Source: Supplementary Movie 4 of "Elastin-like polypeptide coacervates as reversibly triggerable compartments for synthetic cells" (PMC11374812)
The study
The authors make water-in-oil-in-water double emulsion droplets (DEs, about 34 µm across) on a microfluidic chip as cell-sized containers, load them with pH-responsive elastin-like polypeptides (ELPs), and test how the contents respond to pH, temperature and osmolarity. No living cells are present.

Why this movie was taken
It is the on-chip osmolarity test. DEs sit in U-shaped traps with a narrow rear opening, while a junction upstream switches the surrounding fluid between a hypertonic solution (200 mM KCl added; 'Switch on') and an isotonic one (switch off). The DEs contain 25 µM of the ELP PRE-h-46, 4 mol% of it cy3-labelled. Top: bright-field. Bottom: cy3 fluorescence (magenta), showing where the ELP is. Widefield, 10x objective. The printed clock (min:sec) runs from 00:00 to 180:00; the frame interval is not stated. Scale bar 100 µm.

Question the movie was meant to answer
Do the size of the trapped DEs and the distribution of ELP inside them change when the external osmolarity is switched, and if so how and when?

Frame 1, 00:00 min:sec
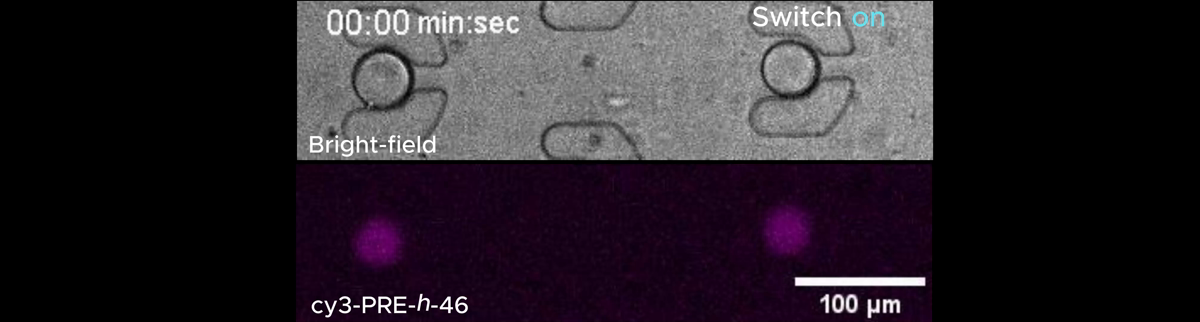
Each trapped droplet is a cell-sized model compartment: an aqueous core holding the pH-responsive polypeptide PRE-h-46, enclosed by an oil shell that acts as the membrane. No living machinery is present, so any response must come from physical chemistry. In other double emulsions, KCl gradients swell or shrink the core as water crosses the oil [PMC7231318], so a hypertonic exterior should draw water out and concentrate whatever is trapped inside. ELPs are soluble when their chains are well hydrated and separate into polymer-rich coacervates when hydration becomes unfavourable. In bulk, PRE-h-46 at 25 µM condenses on acidification, near pH 5-6 at room temperature; in the same polymer family, concentration has only a weak effect on the transition and extra NaCl raised the transition temperature of a sister polymer [PMC10540133], so more salt need not favour condensation here. The experiment asks whether an outside osmotic change alone can alter both volume and ELP state, and whether removing it reverses them.

At time zero the label already reads "on", but the droplets look not yet to have responded. Both are round and taut in their trap mouths, about 45 µm across including the dark rim; the cy3-filled cores are about 37 µm, closer to the nominal 34 µm. The cy3-PRE-h-46 signal is dim and diffuse through each core, with no bright spots and no detectable signal outside, so the ELP is retained and probably dissolved, although widefield at 10x would miss very small assemblies.

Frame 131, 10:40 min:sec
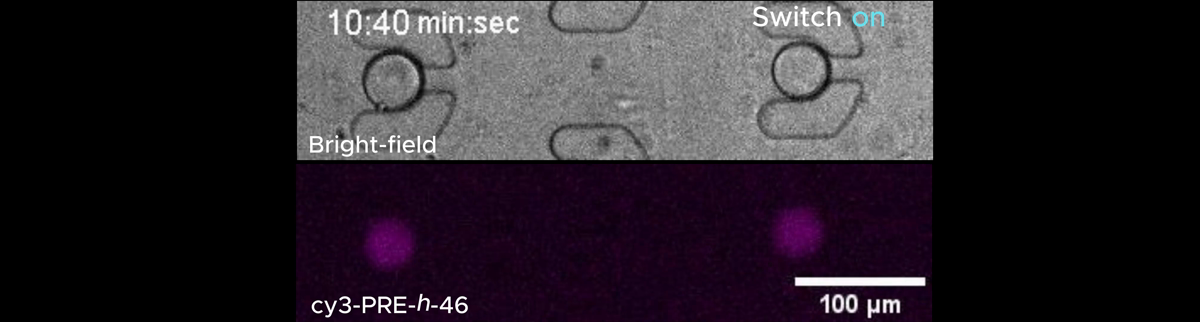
The double emulsions show no sign of water loss after nearly 11 minutes with the switch on; if anything they are still taking up a little water. Both stay round and sit in their traps with outer widths steady to within roughly 1 µm, but the cy3-filled cores widen slightly, by about 0.5-1 µm, while their diffuse cy3 dims slowly by about 5-10%. The two changes go together in both droplets, as slight dilution would produce; bleaching or display variation could contribute to the dimming. PRE-h-46 remains diffuse, without bright spots or detectable leakage.

A hypertonic bath should do the opposite, so the KCl has probably not reached the traps in effective amounts, making "on" the switch setting rather than the salt level around the droplets. In the paper's separate junction test, the flow boundary resettles within seconds of a pressure change, so the wait would lie in downstream transit or in how the label was placed. Slow water permeation alone would explain a delay but not slight swelling. Nothing here reports the outside salt concentration. Without concentration of the core, the ELP has no visible push towards coacervation.

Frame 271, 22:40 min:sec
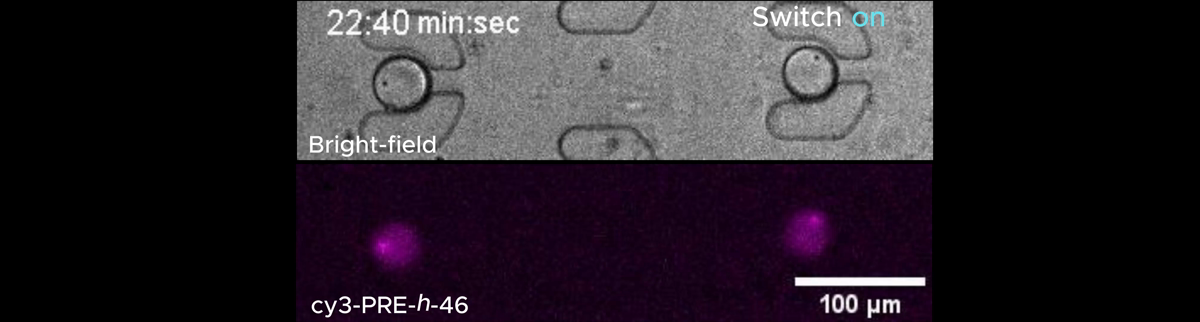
The double emulsions are now losing water, and their PRE-h-46 has begun to phase separate. Shrinkage starts at about 11-13 minutes: both droplets narrow by roughly 2.5-3 µm in outer diameter by 22:40, or 15-20% of the total volume, and their cy3-filled cores narrow by a similar amount while the diffuse cy3 brightens by about a quarter. Together these show the ELP being concentrated. The shading of both droplet rims changes at the same moment while the trap outlines stay equally sharp, so the fluid or flow around the droplets probably changed then. That favours late salt arrival over slow permeation from the start.

About 8 minutes of water loss pass before faint cy3 spots appear at 18:40-19:20, and both cores clearly hold one by 20:40. These brighten and match dark specks in bright-field, so they are dense, ELP-rich bodies, probably coacervates. Each changes position between frames, so it is not fixed to the oil interface. Most ELP remains diffuse. Water loss raises polymer, salt and buffer concentrations together; in related work this polymer family responds strongly to pH and only weakly to its own concentration [PMC10540133], so a small internal pH shift is as plausible a trigger as crowding. No cy3 leakage is visible.

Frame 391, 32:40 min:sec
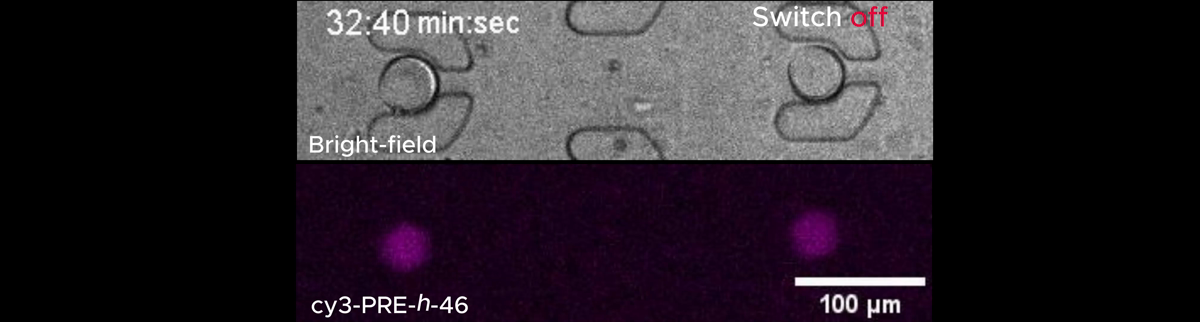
The double emulsions regain water, and their ELP-rich bodies dissolve. The label turns "off" at 23:40, but the bodies already stop brightening at about 22:20, as the droplet rims regain their earlier shading, so the bath at the traps may have changed slightly before the label. One core loses its spot by about 26:20, and the other has only a faint trace that is gone by 27:20. Their bright-field specks disappear too, in both droplets, which favours dissolution over drift out of focus. PRE-h-46 returns to a diffuse signal, with no visible leakage, so the assembly is reversible.

Reswelling is small, about 1-1.5 µm in the cy3-filled core, and runs alongside dissolution: by the time the bodies vanish much of that recovery has happened and the diffuse cy3 has dimmed by roughly 7%. The ELP was therefore probably only just past its solubility threshold, so slight dilution may suffice to rehydrate it.

At about 30-31 minutes the cy3 stops falling, and by 32:40 it is brightening slightly while the rims again take on the shading seen during the earlier water loss. Water loss may thus be starting again although the label still reads "off".

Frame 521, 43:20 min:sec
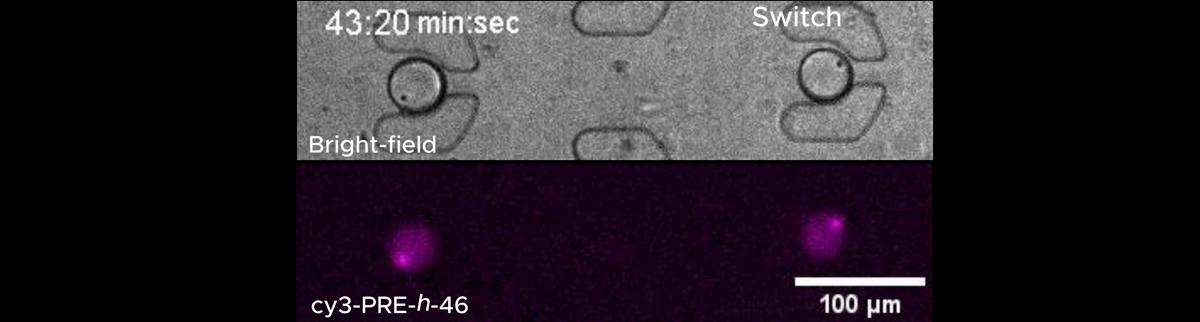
The double emulsions lose water again, and their PRE-h-46 condenses a second time, so the cycle repeats. The label returns to "on" at 34:00, but the diffuse cy3 has been brightening since about 31 minutes, so the label lags the fluid that the droplets feel. Both cores are still uniform in cy3 at about 34:20, each has a small spot at the core edge by 35:00-35:40, and by 37:20 both hold one body matching a bright-field speck. Both droplets shrink by roughly 2 µm in diameter.

From the start of water loss, onset takes about 4 minutes, against about 8 in the first round. The first-round cores were wider and their cy3 dimmer when shrinkage began, whereas now reswelling was incomplete, so less water had to leave. In both rounds the spots appear at nearly the same diffuse cy3 brightness, as expected if condensation begins at a fixed solubility threshold.

The young bodies jump 10 µm or more between frames 20 seconds apart, mostly around the core periphery. That is too fast for diffusion of a micrometre-sized body in a watery core, so flow past the droplets probably stirs their contents. One body per core suggests few nuclei or rapid merging, though no fusion is seen.

At 43:20 the switch label is blank, probably a changeover; the bodies persist, only slightly dimmer than at 42:00.

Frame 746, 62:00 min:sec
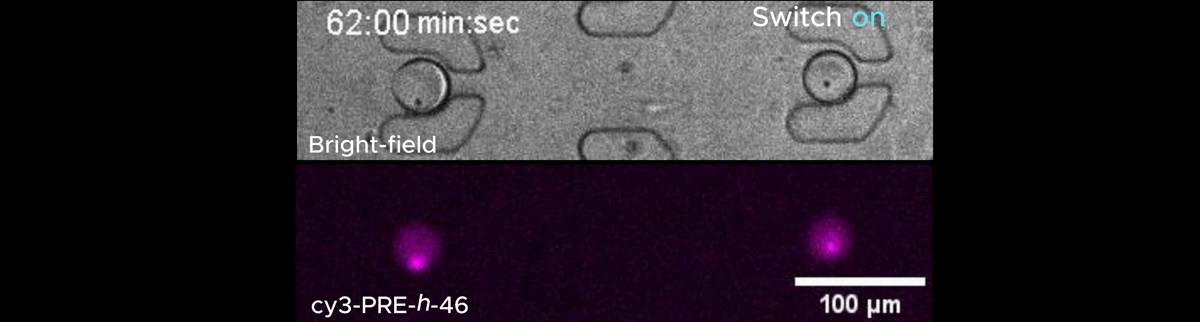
The double emulsions complete another full osmotic cycle: PRE-h-46 dissolves as water returns, then condenses again as water leaves. The blank label at 43:20 did precede a change to "off" at 44:00. The bodies fade through 46:40 and both cores are uniform by about 49:40, when the cy3-filled cores are about 1 µm wider and the diffuse cy3 dimmer, supporting real reswelling.

Water loss resumes at about 51 minutes, with brightening cy3 and the same rim shading as in earlier shrinkage, although the label turns "on" only at 55:00. One core first shows a spot at 53:20, clear by 54:20, while the label still reads "off"; the other follows at about 55:20. The label therefore cannot be used to time the response. Onset comes about 3-5 minutes after water loss begins, similar to the second round and again near the same diffuse cy3 brightness.

The bodies brighten through 62:00 while still jumping several micrometres or more between frames, which fits stirring of the core. Slow growth after fast appearance fits continuing water loss driving more polymer from the dilute phase into an existing dense one. Considerable ELP remains diffuse even then, so condensation is partial. No leakage is apparent, and the repeated recovery argues against irreversible aggregation.

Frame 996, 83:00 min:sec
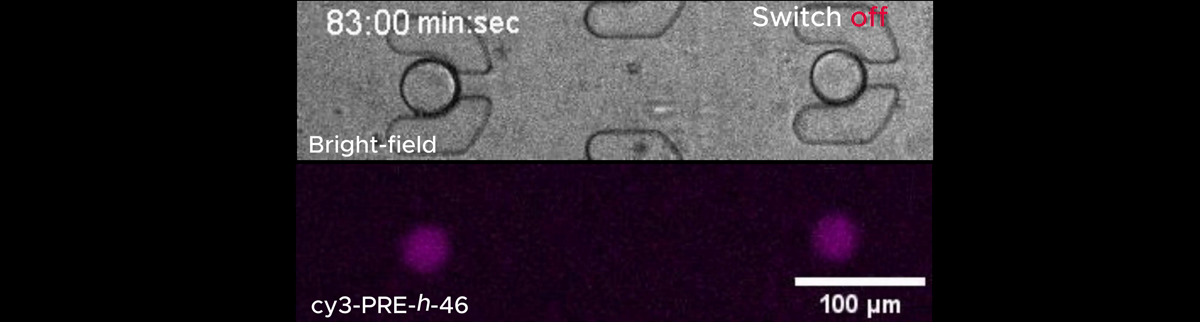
The double emulsions finish their third osmotic round: the bodies grow as water keeps leaving, then redissolve as it returns. While the label is "on", each core keeps one bright, mobile ELP-rich body that enlarges until about 70 minutes, as the droplets narrow by a further 1 µm or so. The label turns "off" at 70:00, and shrinkage stops at about the same time. The bodies then fade gradually, only somewhat weaker at 72:40 and clearly weaker at 76:00. By 79:20 one core is uniform or nearly so while the other keeps a faint trace, and both are clear by about 81 minutes.

This dissolution takes about 9-10 minutes, longer than the earlier ones of roughly 4-5. The longer shrinking period, about 19 minutes, concentrated the cores further and built larger dense bodies, so more water had to re-enter before the polymer rehydrated. Between 70 and 83 minutes the droplets widen by about 2-2.5 µm, ending about 1-1.5 µm wider than at 62:00. At about 82-83 minutes the diffuse cy3 stops dimming, so the next reversal may be near. No leakage or persistent aggregate is visible, and condensation remains reversible.

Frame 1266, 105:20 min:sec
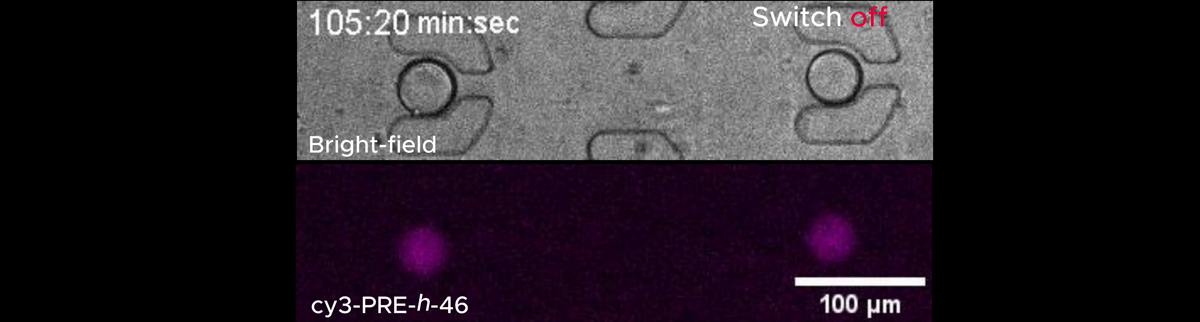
The double emulsions complete a fourth osmotic round, with PRE-h-46 again condensing as water leaves and redissolving as it returns. The diffuse cy3 begins to brighten at about 83-84 minutes and the label turns "on" at 85:00. Faint spots come and go in one core from about 85:00, the other has a tiny one at its edge by 86:40, and both hold clear spots by 88 minutes. Such staggered onset is expected if nucleation is partly random, or if the cores differ slightly in composition or water loss. By 94:00 each has one bright body matching a bright-field speck, with the droplets about 1.5-2 µm narrower. Both droplets also step about 4 µm out of their traps together near 90 minutes and return at about 95, without any matching jump in size, so flow or pressure probably sets their seating.

The label turns "off" at about 95:40. The bodies are dimmer at 98:00, one core is uniform by about 101 minutes and the other by about 103, and both are clear at 105:20, with widths back near their 83:00 values. Clearance takes about 5-8 minutes, quicker than the 9-10 of the previous round, after a shorter shrinking period that built smaller bodies. This supports the idea that larger water loss delays dissolution. No leakage or lasting aggregate is visible.

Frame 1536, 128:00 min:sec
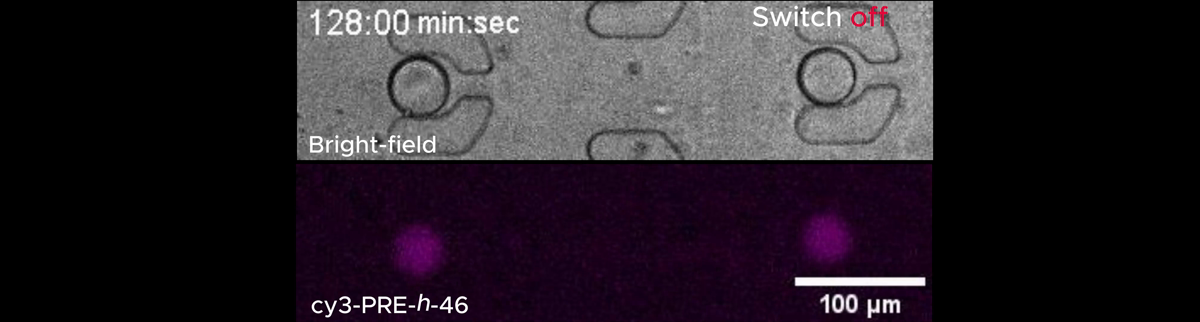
The double emulsions keep taking up water through a long "off" period, and their PRE-h-46 stays dissolved. The label is "off" throughout, and the cy3 stays diffuse with no bright body, so the ELP had already passed below its condensation threshold before swelling ended. Both droplets widen by about 2 µm, to roughly 45 and 43 µm at the centre of the dark rim, without a clear plateau. The cy3-filled cores widen by a similar amount and dim by about 13%, close to what dilution of a fixed amount of ELP in a widening sphere would give. Water entry therefore continues well after dissolution; shorter off periods probably left reswelling incomplete.

Both droplets also move about 5-6 µm out of their traps, away from the rear openings, while the traps stay still. The largest step falls at about 110 minutes and happens in both droplets together within about a minute, whereas the swelling is gradual. A flow or pressure change is therefore the likelier cause, though a growing droplet could also be wedged outward.

No leakage or lasting aggregate is apparent.

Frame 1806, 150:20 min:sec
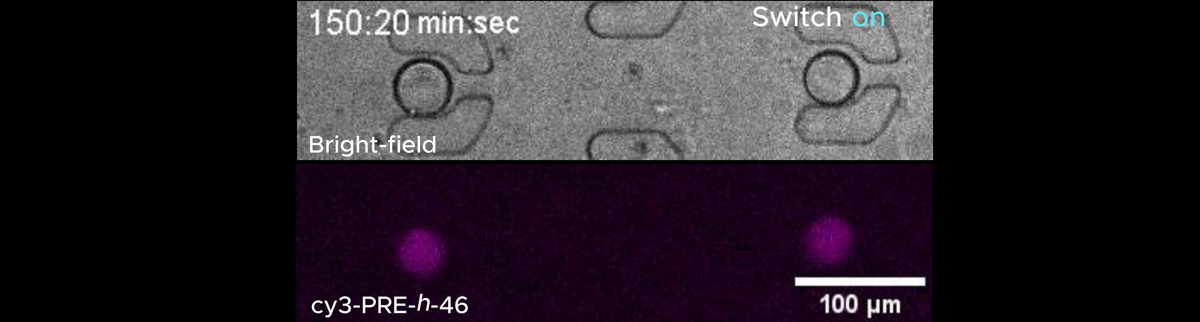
The double emulsions reach their most swollen state, then begin to lose water again, but their PRE-h-46 has not yet condensed. Droplet and core widths peak, and the diffuse cy3 is dimmest, at about 130-134 minutes. From then on both droplets narrow and the cy3 brightens, so water is leaving while the label still reads "off"; by 142 minutes the droplets are already about 1 µm narrower. The bath around the traps may have become hypertonic before the label says so, but nothing here measures it. This time the rims keep their shading, so that change in appearance is not required for water loss.

The blank label at 143:00 marks the changeover, with "on" at 143:20. At that moment both droplets step about 2-3 µm back into their traps, too abruptly for shrinkage, so switching probably changes the flow. By 150:20 both are about 2 µm narrower than at their widest.

The cy3 is about 20% brighter than at its minimum, in keeping with concentration, but stays diffuse. No bright body appears after about 7 minutes of "on", and nearly 20 minutes of slow water loss, whereas earlier restarts condensed within about 4 minutes of the start of shrinkage. The long off period left the cores further from the solubility threshold, so more water must leave first. Similarly swollen starting cores may explain part of the first lag.

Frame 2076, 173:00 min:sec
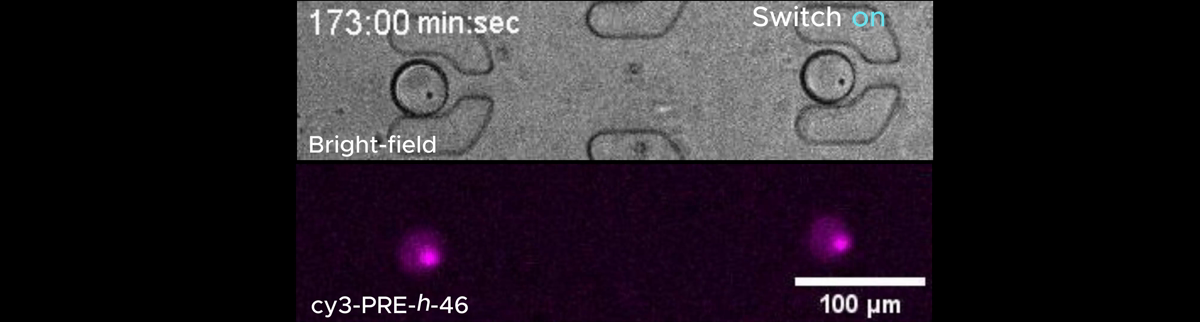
The osmotic shrinkage pushes PRE-h-46 past its condensation threshold again, and this prolonged hypertonic exposure lets the dense bodies grow. Tiny bright-field specks appear in both cores at about 152:20-152:40, with only a hint of cy3 enrichment. Onset therefore comes about 9 minutes after the label turned on and about 20 after shrinkage began, supporting the idea that the more swollen cores had to lose more water first. It again occurs near the diffuse cy3 brightness seen at earlier onsets, as a solubility threshold predicts.

One mobile body per core is clear in cy3 by 154-158 minutes and brightens through 173:00 as its speck enlarges. The cy3 outside the bodies, which had been rising, now stays level while the droplets narrow by a further 1 µm and the cores by perhaps 2 µm. That is expected of phase separation: polymer in excess of its solubility goes into the dense phase, leaving the dilute phase near saturation. Considerable ELP remains diffuse.

The bodies shift only 1-3 µm between most frames, much less than in the second and third rounds, so stirring of the core is weaker. Both droplets step about 2-3 µm outward at about 160-161 minutes without swelling, and the bodies shift within the cores just afterwards, as a change in flow would produce. No leakage is apparent.

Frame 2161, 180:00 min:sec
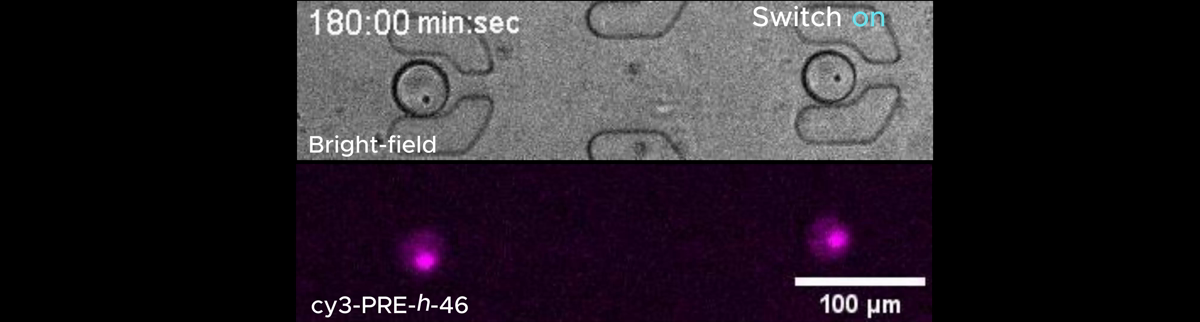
The double emulsions approach, but have not clearly reached, a steady condensed state under continued hypertonic exposure. PRE-h-46 stays split between one dense body and a dilute phase in each core, and droplet width falls by only about 0.3-0.5 µm, so slow water loss may continue. The dense bodies still gain some cy3: growth appears slower in one core, where the brightest pixels reach the display limit and may hide part of it, and continues in the other. The diffuse cy3 stays nearly level, as expected if the dilute phase is held near saturation. The bodies keep shifting by about 1-2 µm between frames and remain inside the core rather than spread along the oil, so even these older bodies show no sign of wetting it. No cy3 leakage is apparent.

Over three hours, the same droplets condensed their ELP five times and redissolved it four times. Volume and ELP state therefore change together and reversibly as outside osmolarity is cycled, with the delay to onset probably set by how swollen the core was beforehand. Concentrated polymer, changed salt or a pH shift could each contribute, and the movie cannot separate them. It ends before testing reversal of this last condensation.

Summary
Each double emulsion is a cell-free compartment: an oil shell passes water but keeps PRE-h-46 inside. Hypertonic KCl probably draws water out, concentrating the core until the ELP dehydrates and separates into a dense, coacervate-like body. Isotonic fluid lets water return and the ELP redissolve.

For about 11 minutes of the first "on" period the droplets lost no water, and their cores even seemed to dilute slightly. They then shrank, and both cores held an ELP-rich body by 20:40. These dissolved by 27:20 after the switch turned off. Condensation recurred at about 35:00, 53:20-55:20 and 85:00-86:40, and dissolution was complete by about 49:40, 81:00 and 103:00. During the long "off" period the droplets swelled further, peaking at about 130-134 minutes, then began shrinking before the label changed at 143:20. The fifth condensation began at about 152:20, and the bodies were still growing slowly near 180:00. Much of the ELP remained diffuse throughout, and no leakage was visible.

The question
Yes, both change, and reversibly. ELP distribution is answered clearly: diffuse cy3 at 00:00, 32:40, 83:00 and 128:00 contrasts with one bright body per core, matching a bright-field speck, at 180:00. Size changes are small but consistent in both droplets: outer width falls by about 2-3.5 µm per round, roughly 15-20% of volume in the first, and recovers afterwards, while the diffuse cy3 brightens and dims in step. Timing relative to the printed label is less certain. Turning points often come one to several minutes before the label, and about 10 minutes before it in the last round, so the label is not an exact record of the fluid at the traps. Measured from the start of shrinkage, condensation takes about 8, 4, 3-5, 3-4 and 20 minutes in the five rounds. Mechanism is answered only partly: water movement fits, but outside salt and internal pH are not measured, cy3 gives only relative concentration, and only two droplets are shown, without a constant-osmolarity control.

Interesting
Condensation behaves like a solubility threshold. Each round starts from a different degree of swelling, yet spots appear at nearly the same diffuse cy3 brightness, and in the long last round that brightness then stays level while the body grows. Delay therefore reflects osmotic history: more swollen cores must lose more water. Confidence is moderate, because brightness is affected by display and optics. Varying "off" duration while a dye reports salt arrival at the traps would test this.

Each core usually shows one mobile body. Rare nucleation, rapid fusion or ripening could produce this. In the second and third rounds bodies jump up to 10 µm or more in 20 seconds, but only 1-2 µm late in the last, so flow outside probably stirs the cores, and stirring might help nuclei meet. The movement is clear, the cause uncertain. Fast confocal imaging at onset with flow stopped could distinguish these routes, and FRAP could test whether the body is liquid.

What dehydrates the ELP is open. In earlier work on this polymer family, condensation depended sharply on pH and only weakly on polymer concentration, and more NaCl raised the transition temperature of a sister polymer [PMC10540133], so simple salting-out cannot be assumed. Dissolution was slowest, about 9-10 minutes, after the longest mid-movie shrinking period, and quicker after shorter ones, suggesting that clearance depends on accumulated water loss. An internal pH dye, and impermeant osmolytes such as sucrose in place of KCl, would help separate concentration from pH and salt effects.

